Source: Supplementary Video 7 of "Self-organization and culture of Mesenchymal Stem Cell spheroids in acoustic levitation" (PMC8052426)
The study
The authors hold human mesenchymal stem cells (MSCs), isolated from adipose tissue of a healthy donor, in acoustic levitation for 24 h in a perfused chip with a 2 MHz ultrasonic transducer, then test the state of the resulting spheroids.

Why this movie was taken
After levitation, spheroids were collected and reseeded in standard culture plates, then followed by time-lapse video microscopy (the text names a Nikon Biostation; the methods also mention an Incucyte). Greyscale images with no fluorescent marker described; they look like transmitted light, probably phase contrast. Three panels: left, overview with two spheroids (bar 1 mm); middle, enlargement of the red box at the edge of the lower spheroid (bar 200 µm); right, further enlargement of the blue box (bar 100 µm). The printed clock runs from 00h00m to 20h40m, about 10 min per frame if frames are evenly spaced. The time between reseeding and clock zero is not stated.

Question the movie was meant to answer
How do the spheroids and their cells behave on a plastic surface after levitation?

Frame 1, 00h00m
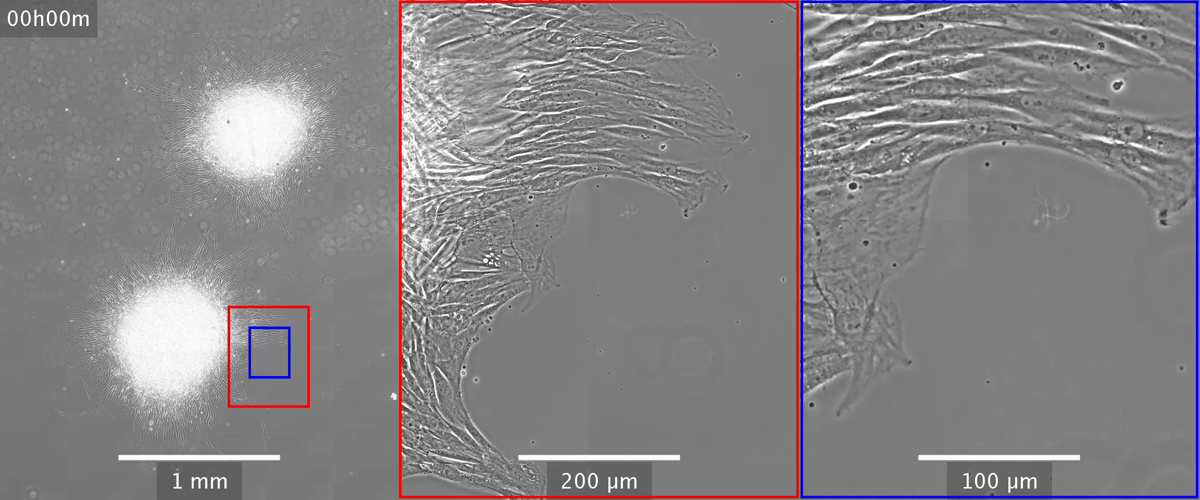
Each spheroid is a cohesive aggregate of adipose-derived MSCs, and it is being tested for whether its cells can still adhere and migrate after 24 h without a solid surface. In MSC aggregates generally, cadherin contacts and secreted matrix hold cells together. On culture plastic, integrins can grip adsorbed proteins such as fibronectin, actin polymerisation pushes the front forward, and myosin contraction pulls the body along. Spreading therefore reflects a contest between cohesion within the aggregate and traction on the plastic.

That contest is already well under way at clock zero: both spheroids keep a dense, multilayered core, roughly 0.6–0.7 mm across, surrounded by a radial halo of emigrated cells. At the lower spheroid's edge, elongated, spindle-shaped MSCs leave side by side in streams reaching several hundred micrometres, so attachment must have begun well before filming. Their alignment probably comes from crowding, mutual contact guidance and outward polarity toward free plastic.

Between streams, a very thin lamella spreads over the substrate, and smooth concave margins span between protruding tips, the shape expected of a contractile edge held at separate adhesions. Nuclei with distinct nucleoli and flattened bodies suggest healthy cells. The empty bay ahead will show whether they keep advancing; one frame cannot tell migration from division.

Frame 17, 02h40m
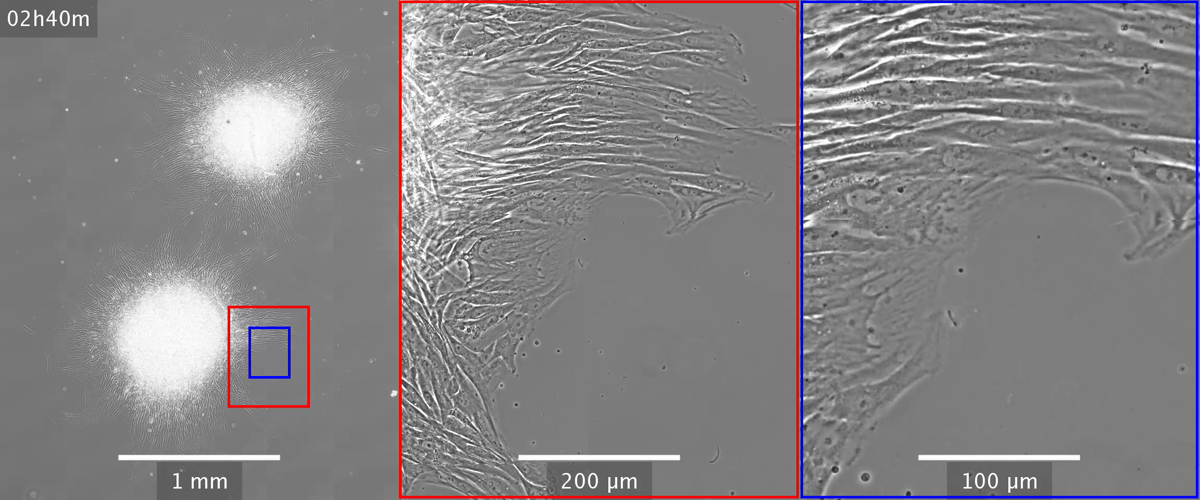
The MSCs are still advancing onto the plastic, so at this margin traction continues to draw cells out of the aggregate. The leading tip of the lower stream moves outward by about 50–60 µm in 2h40, roughly 20 µm/h. One spindle-shaped neighbour outruns it: from 00h40 to 02h40 its whole body travels about 85 µm, some 40 µm/h, behind a thin process that passes the edge of the enlarged field, while a fine tail still links it to the sheet. Single cells can therefore move faster than the front they belong to. By 1h50 the stream tip has splayed into two anchored points with a taut arc between them, probably where actin-driven protrusion is held at separate adhesions under myosin tension.

The bay wall advances less evenly. Its forked protrusion becomes a single point, then merges into a broader edge by 2h40, suggesting that adhesions are released and remade. Elongated cell bodies now occupy the once nearly bare lamella, and the concave gap below partly fills, so cells follow the thin front rather than only extending it. I see no clear division at this edge; migration and spreading explain its advance. Both cores remain dense, with no obvious shrinkage.

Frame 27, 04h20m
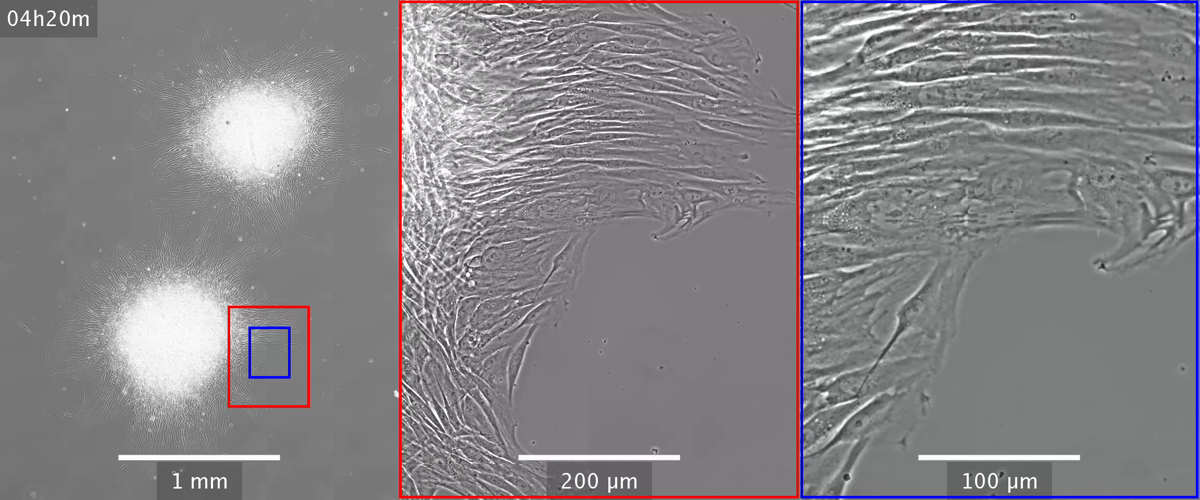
The MSCs keep pushing outward while also closing gaps in their own front, turning a ragged margin into a more continuous sheet. The leading stream gains at least 30 µm and leaves the enlarged field, so its pace of roughly 20 µm/h holds. Beneath it, broad, flat cell bodies with visible nuclei fill the arc behind the hooked protrusion, and its deep curve flattens, as expected when cells spread between fixed adhesions under tension.

Along the bay wall, a flat, fan-like cell margin forks by 03h50, then a compact spindle with a long, thin process lies there by 04h20. It is aligned along the margin rather than outward, probably because actomyosin tension and neighbour contact steer it. Farther down, an elongated cell bridges the former notch, leaving a smooth edge.

Small, bright, round bodies persist from about 03h10 where cells are crowded behind this edge. They could be blebs, vacuoles or remnants of a damaged cell. No division is evident, and both cores remain dense.

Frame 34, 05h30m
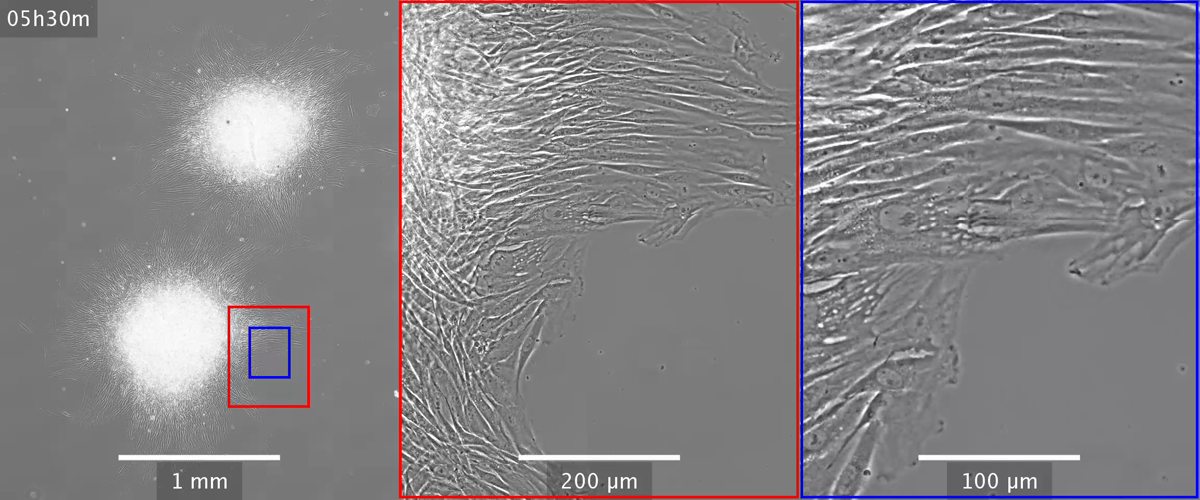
The MSCs along the bay wall turn from lying along the margin to pushing out across it, so this part of the front regains outward polarity. The compact spindle and its long, thin process are still present at 04h40 but gone by 05h00. Flat cytoplasm now lies there, and an elongated process points outward to a ruffled tip at the edge. The spindle probably released its long attachment and respread, although I cannot follow its outline throughout. That cell's alignment along the margin was therefore short-lived, but a second spindle farther down the wall keeps lying along the edge throughout, so the turn is local. The wall gains roughly 10–25 µm, most in its lower part.

At the stream's underside, the narrow hook broadens into a ridged fan but advances only slightly, suggesting that renewed protrusion is balanced by tension. The straight edge behind it remains taut.

The round bodies behind the wall become less distinct, while small bright granules gather in a flat, nucleated cell nearby, perhaps vesicles or lipid droplets. I see no division, and both cores remain dense.

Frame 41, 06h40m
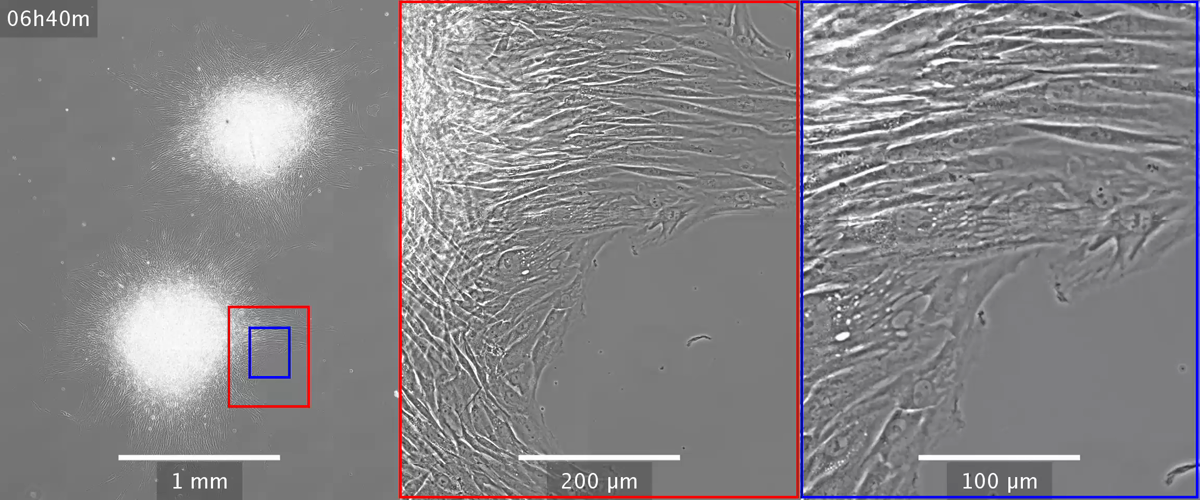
The MSCs are filling the inner corner between the stream and the bay wall, so the front now closes sideways as well as moving outward. At 05h30 the two margins meet almost at a right angle. By 05h50 a thin web starts to span them, and by 06h40 its junction with the stream has shifted outward by about 40 µm, leaving a smooth concave edge. Elongated wall cells fan diagonally into this web, so crawling cells probably support it, while myosin tension between anchored ends could keep the edge curved. These images cannot separate the two contributions.

Farther down, the wall also advances, by roughly 20 µm in places. The ridged fan under the stream gains only about 10 µm, consistent with the protrusion–tension balance suggested earlier.

Bright granules persist in the wall cells as the margin spreads, so whatever they are, they do not stop its advance. I see no clear division, and both cores remain dense.

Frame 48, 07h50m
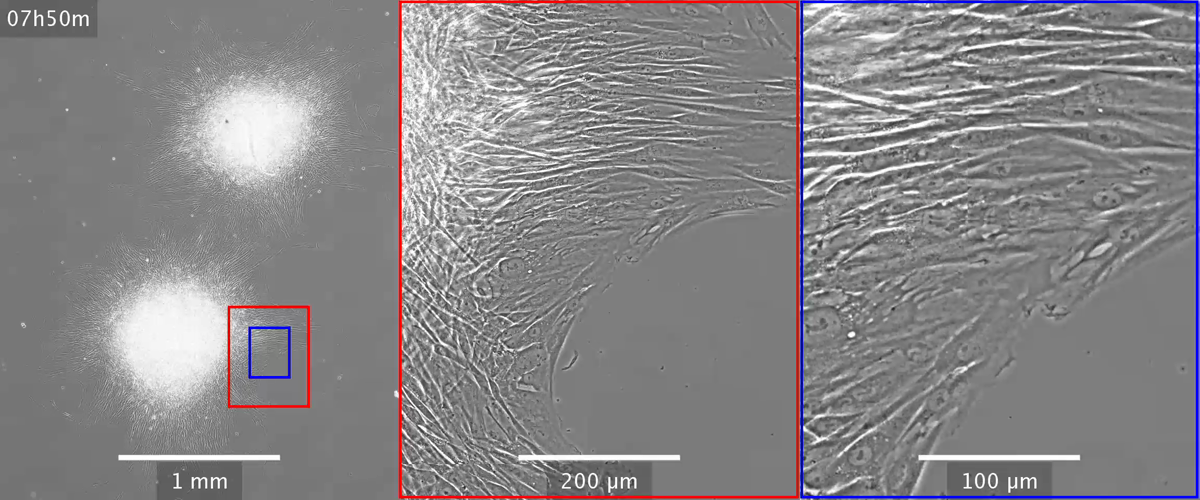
The MSCs complete the closure of the inner corner, leaving one nearly straight diagonal front between the stream and the bay wall. Wall cells advance roughly 10–25 µm in places, and from 07h20 to 07h40 flat cytoplasm fills the notch beside the fan. Elongated cells behind this new edge lie obliquely toward it, again suggesting that crawling cells occupy the gap.

The ridged fan does not drive this advance. Its outer tip barely moves while its body narrows from a splayed shape into a slim bundle along the margin, and the stream's underside beside it draws back by around 10 µm. By 07h40 a bright, lens-shaped body lies within the bundle, consistent with a cell thickening as it contracts. Probably, side adhesions let go while the tip held, allowing myosin tension to realign it.

In the stream behind, a thin process crosses obliquely from about 07h20, so cells can climb over aligned neighbours. Wall-cell granules are less conspicuous by 07h50, though they may be out of focus. I see no division; both cores stay dense.

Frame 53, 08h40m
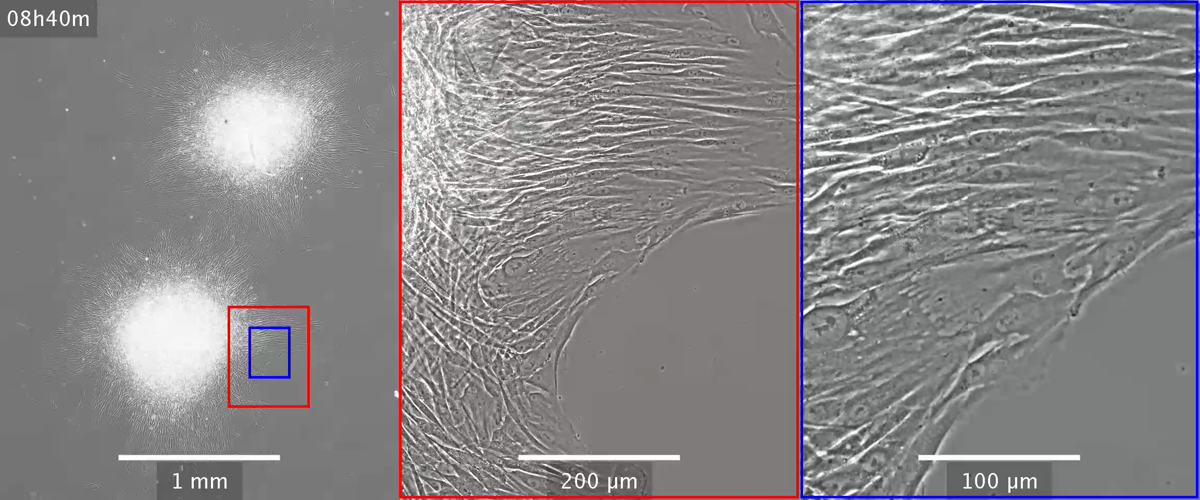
The MSCs now settle into the gap they have closed, with corner cells flattening while the bay wall keeps probing forward. The wall cells advance by roughly 15–20 µm beside the former notch, but in steps. A short protrusion with a dark, ragged tip stands out at 08h10 and is smaller by 08h20. By 08h40 thin cytoplasm lies ahead of an elongated wall cell, consistent with actin-driven lamellae being extended, withdrawn and re-extended until adhesions hold.

The bright, lens-shaped body in the bundle stays thick until about 08h10, then loses its outline by 08h40, leaving flat cytoplasm, a ruffled internal border and visible nuclei. No daughter pair appears, so a contracted cell respreading fits better than mitotic rounding. The bundle still ends in a ragged tip at the margin, and the stream's underside barely moves.

Broad, flat, nucleated cells occupy the corner behind this edge, where traction is probably spread over more adhesions. Both cores remain dense.

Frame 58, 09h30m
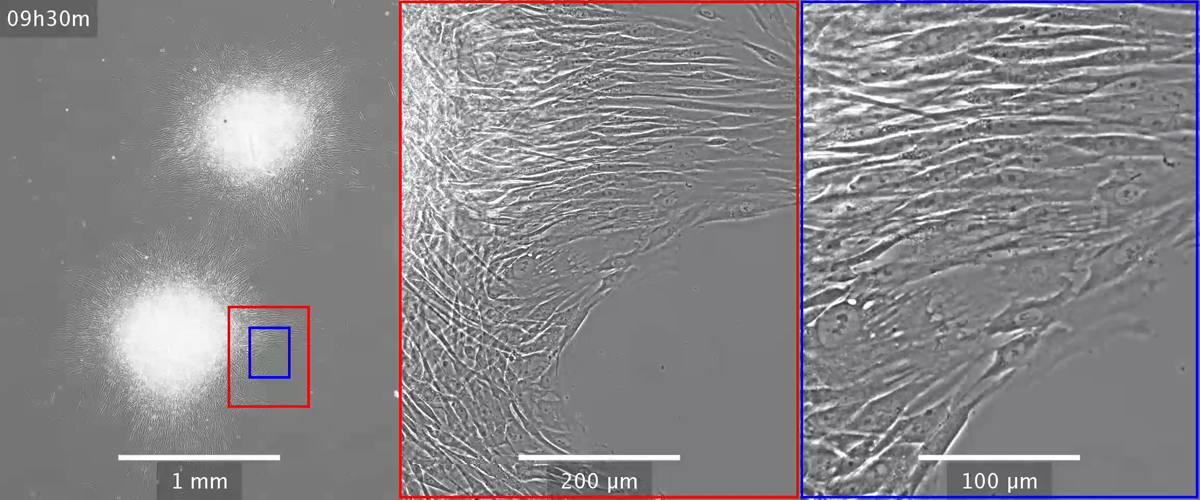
The MSCs renew protrusion from the closed corner, with the former bundle tip as the source. By 09h00 a very thin, irregular lamella lies ahead of that tip, and by 09h30 it reaches roughly 20–30 µm beyond the old margin. The cell bodies behind move much less, so actin polymerisation has probably extended the edge before myosin contraction hauls the rest forward. The bundle that held this margin taut is therefore also a site that can restart advance. The bay wall farther down barely moves, so outgrowth remains patchy.

Deeper in the corner, one cell process withdraws toward the core. It is shortened by 08h50, its end is a bright, rounded knob by 09h00, and a small bright sphere and short bright streaks remain. This fits adhesions giving way under tension and leaving retraction fibres or fragments, although local blebbing is possible. The large flat cell beside it stays spread. I see no division, and both cores remain dense.

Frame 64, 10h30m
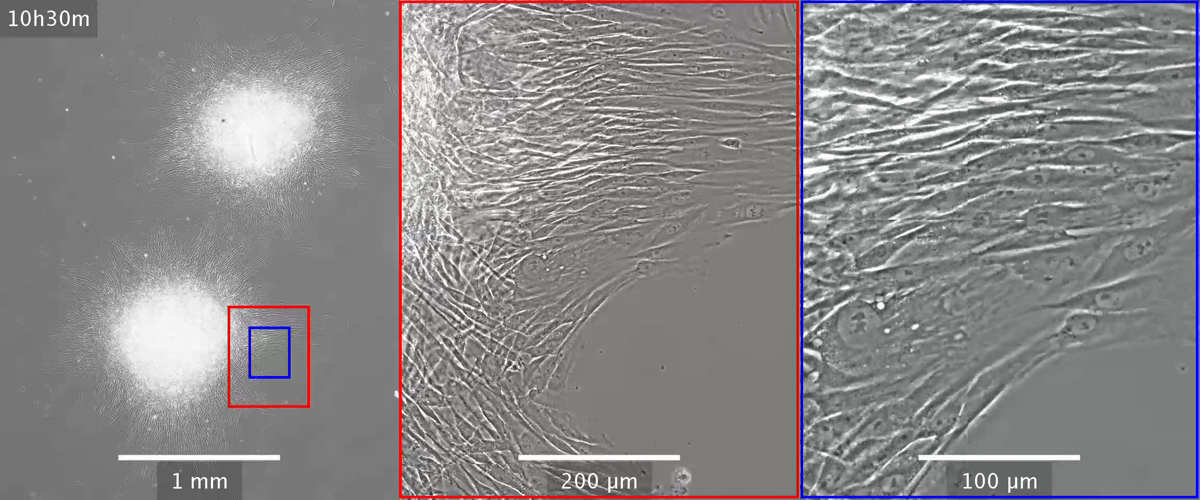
Two neighbouring MSCs at the closed corner now bring their bodies forward behind the thin lamella, supporting the earlier idea that protrusion leads and contraction follows. Their nuclei lie one above the other along the margin, and each shifts outward by roughly 50 µm in the hour. Ahead of them are two dark, ragged tips; the one that can be followed from 09h30 gains only about 20 µm up to 10h20, so the bodies catch up with their own fronts. By 10h30 the corner joins the stream's underside in a smooth concave arc, probably held by tension between adhesions. The bay wall below advances much less.

In the stream, a spindle compacts into a short, refractile cell by about 09h30 and stays so; contraction, damage or mitotic rounding could explain it, and no daughters appear. A separate round body, about 20 µm wide, enters the bare bay at 09h40, moving over 100 µm in 50 min before slowing beside the lower margin. This greatly exceeds the sheet's pace and shows no spread contacts, so it is probably a drifting, loosely attached cell or debris. Both cores remain dense.

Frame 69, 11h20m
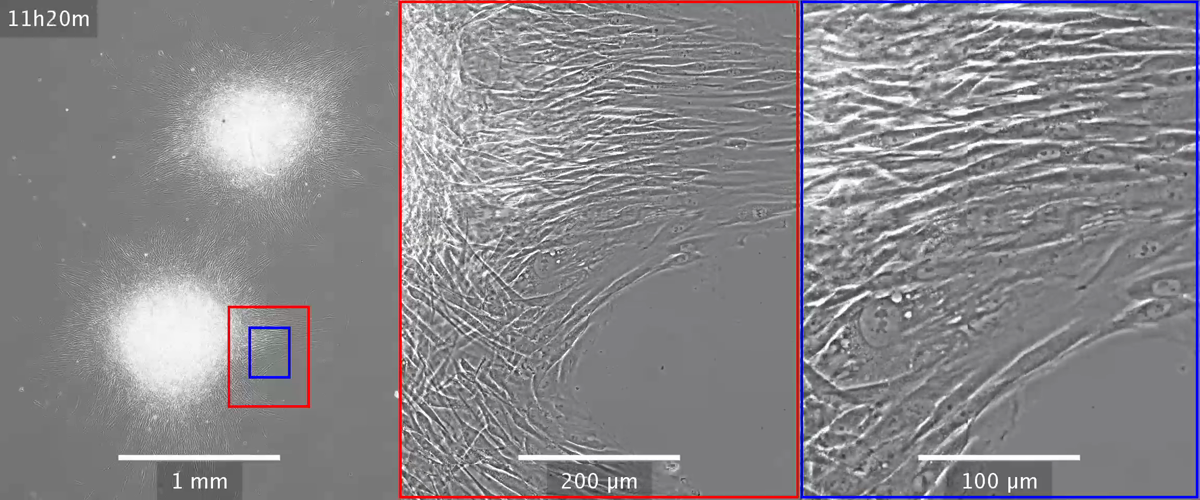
The lower of the two corner MSCs now migrates along the margin rather than straight into the bay, turning the ragged corner into a smooth, taut arc. Its nucleus shifts roughly 45 µm toward the stream, ending just beneath its neighbour's, while its trailing part becomes a long, narrow process along the bay wall. Probably the front gripped beneath the stream and myosin tension pulled the body forward before the rear let go. The same cell also probes the bay: a very thin lamella with a dark tip hangs from it by 10h50–11h00 and reaches about 50–60 µm onto bare plastic by 11h20. A small, ragged-tipped protrusion also appears farther down the wall from 11h00.

Behind it, clusters of small, bright round bodies enlarge at 10h50–11h00, then mostly disperse beside a flat cell that keeps its nucleus and spread shape. Transient blebbing or vacuoles fit better than death of that cell.

The refractile stream cell loses its bright outline as it probably flattens, but it stays in place without visible daughters, making division less likely. The drifting round body has stopped travelling and lingers at the bay's lower margin, still round at 11h20, so it is held there loosely or simply resting. Both cores remain dense.

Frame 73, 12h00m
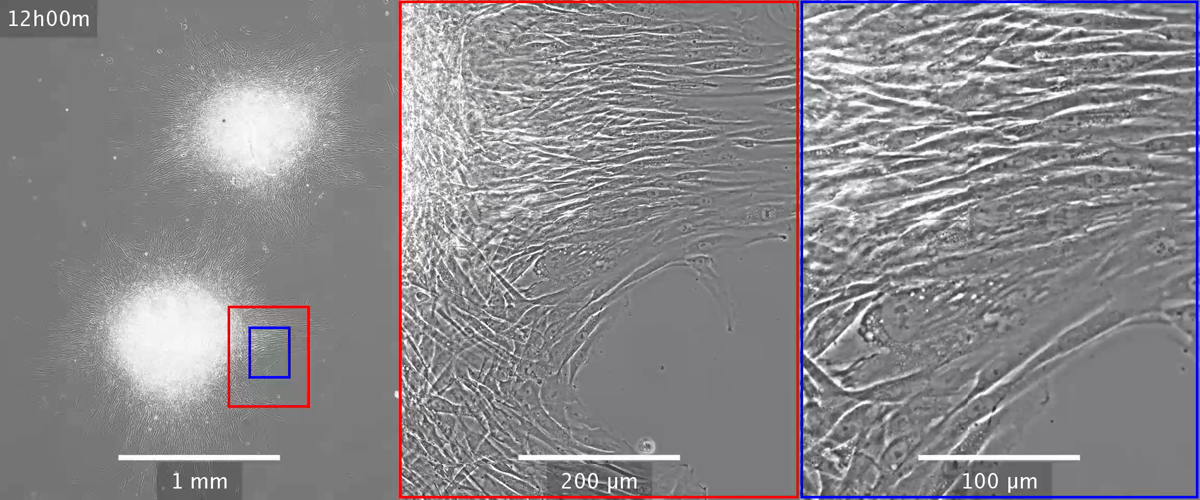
The lower corner MSC turns from migrating along the margin to reaching into the bay. Its thin lamella narrows into a process whose tip advances about 45 µm in 40 min, extending roughly 80 µm onto bare plastic by 12h00. That outpaces the sheet's roughly 20 µm/h several-fold, while the nucleus still sits at the base of the process, so this is probably actin-driven protrusion ahead of the body; whether it will anchor and pull the cell in is still open. The neighbour above it takes a different course and its nucleus continues toward the stream, so two touching cells choose different directions. The trailing process of the lower cell stays taut along the smooth arc.

The small ragged protrusion on the bay wall fails: it withdraws by 12h00, leaving only a dark speck, probably because its adhesions were too weak.

Deeper in, a bright rounded body beside the flat cell swells at 11h40, then is replaced by small granules, while the large nucleus appears to shift outward by about 15 µm. This supports transient blebbing or vacuoles in a living cell. The drifting round body stays at the lower margin of the bay. I see no division, and both cores remain dense.

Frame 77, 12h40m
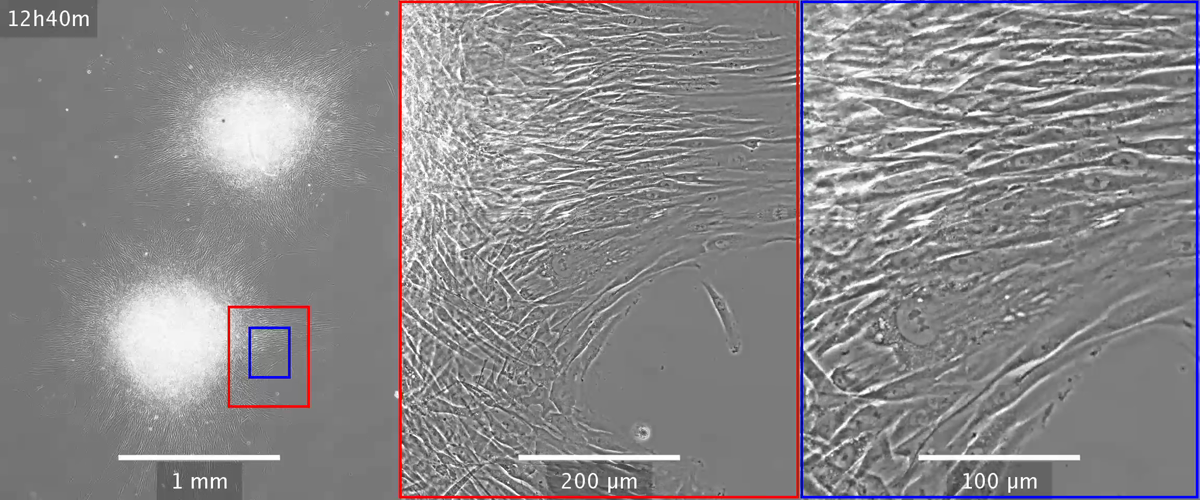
An MSC now leaves the front as a single cell, moving its whole body onto the bare plastic. This answers the question left at 12h00: the process held, and the body followed it. Its tip gains about 30 µm in 40 min, while the nucleus slides from the arc into the process and travels about 60 µm, roughly 90 µm/h and far faster than the sheet. The process stays pale until about 12h10, then fills and becomes a refractile spindle by 12h30, when its rear breaks from the arc; by 12h40 the gap is roughly 20 µm. Probably, the front adhesions gripped, myosin contraction pulled in the body, and rear and neighbour contacts gave way. Cohesion within this sheet therefore does not prevent single-cell escape, although a fine fibre could still connect it.

Behind it, the sheet's edge remains a smooth, taut arc rather than tearing open. In the deeper flat cell, the bright bodies shrink and disperse around a persistent large nucleus, further favouring blebs or vacuoles in a living cell. I see no division, and both cores remain dense.

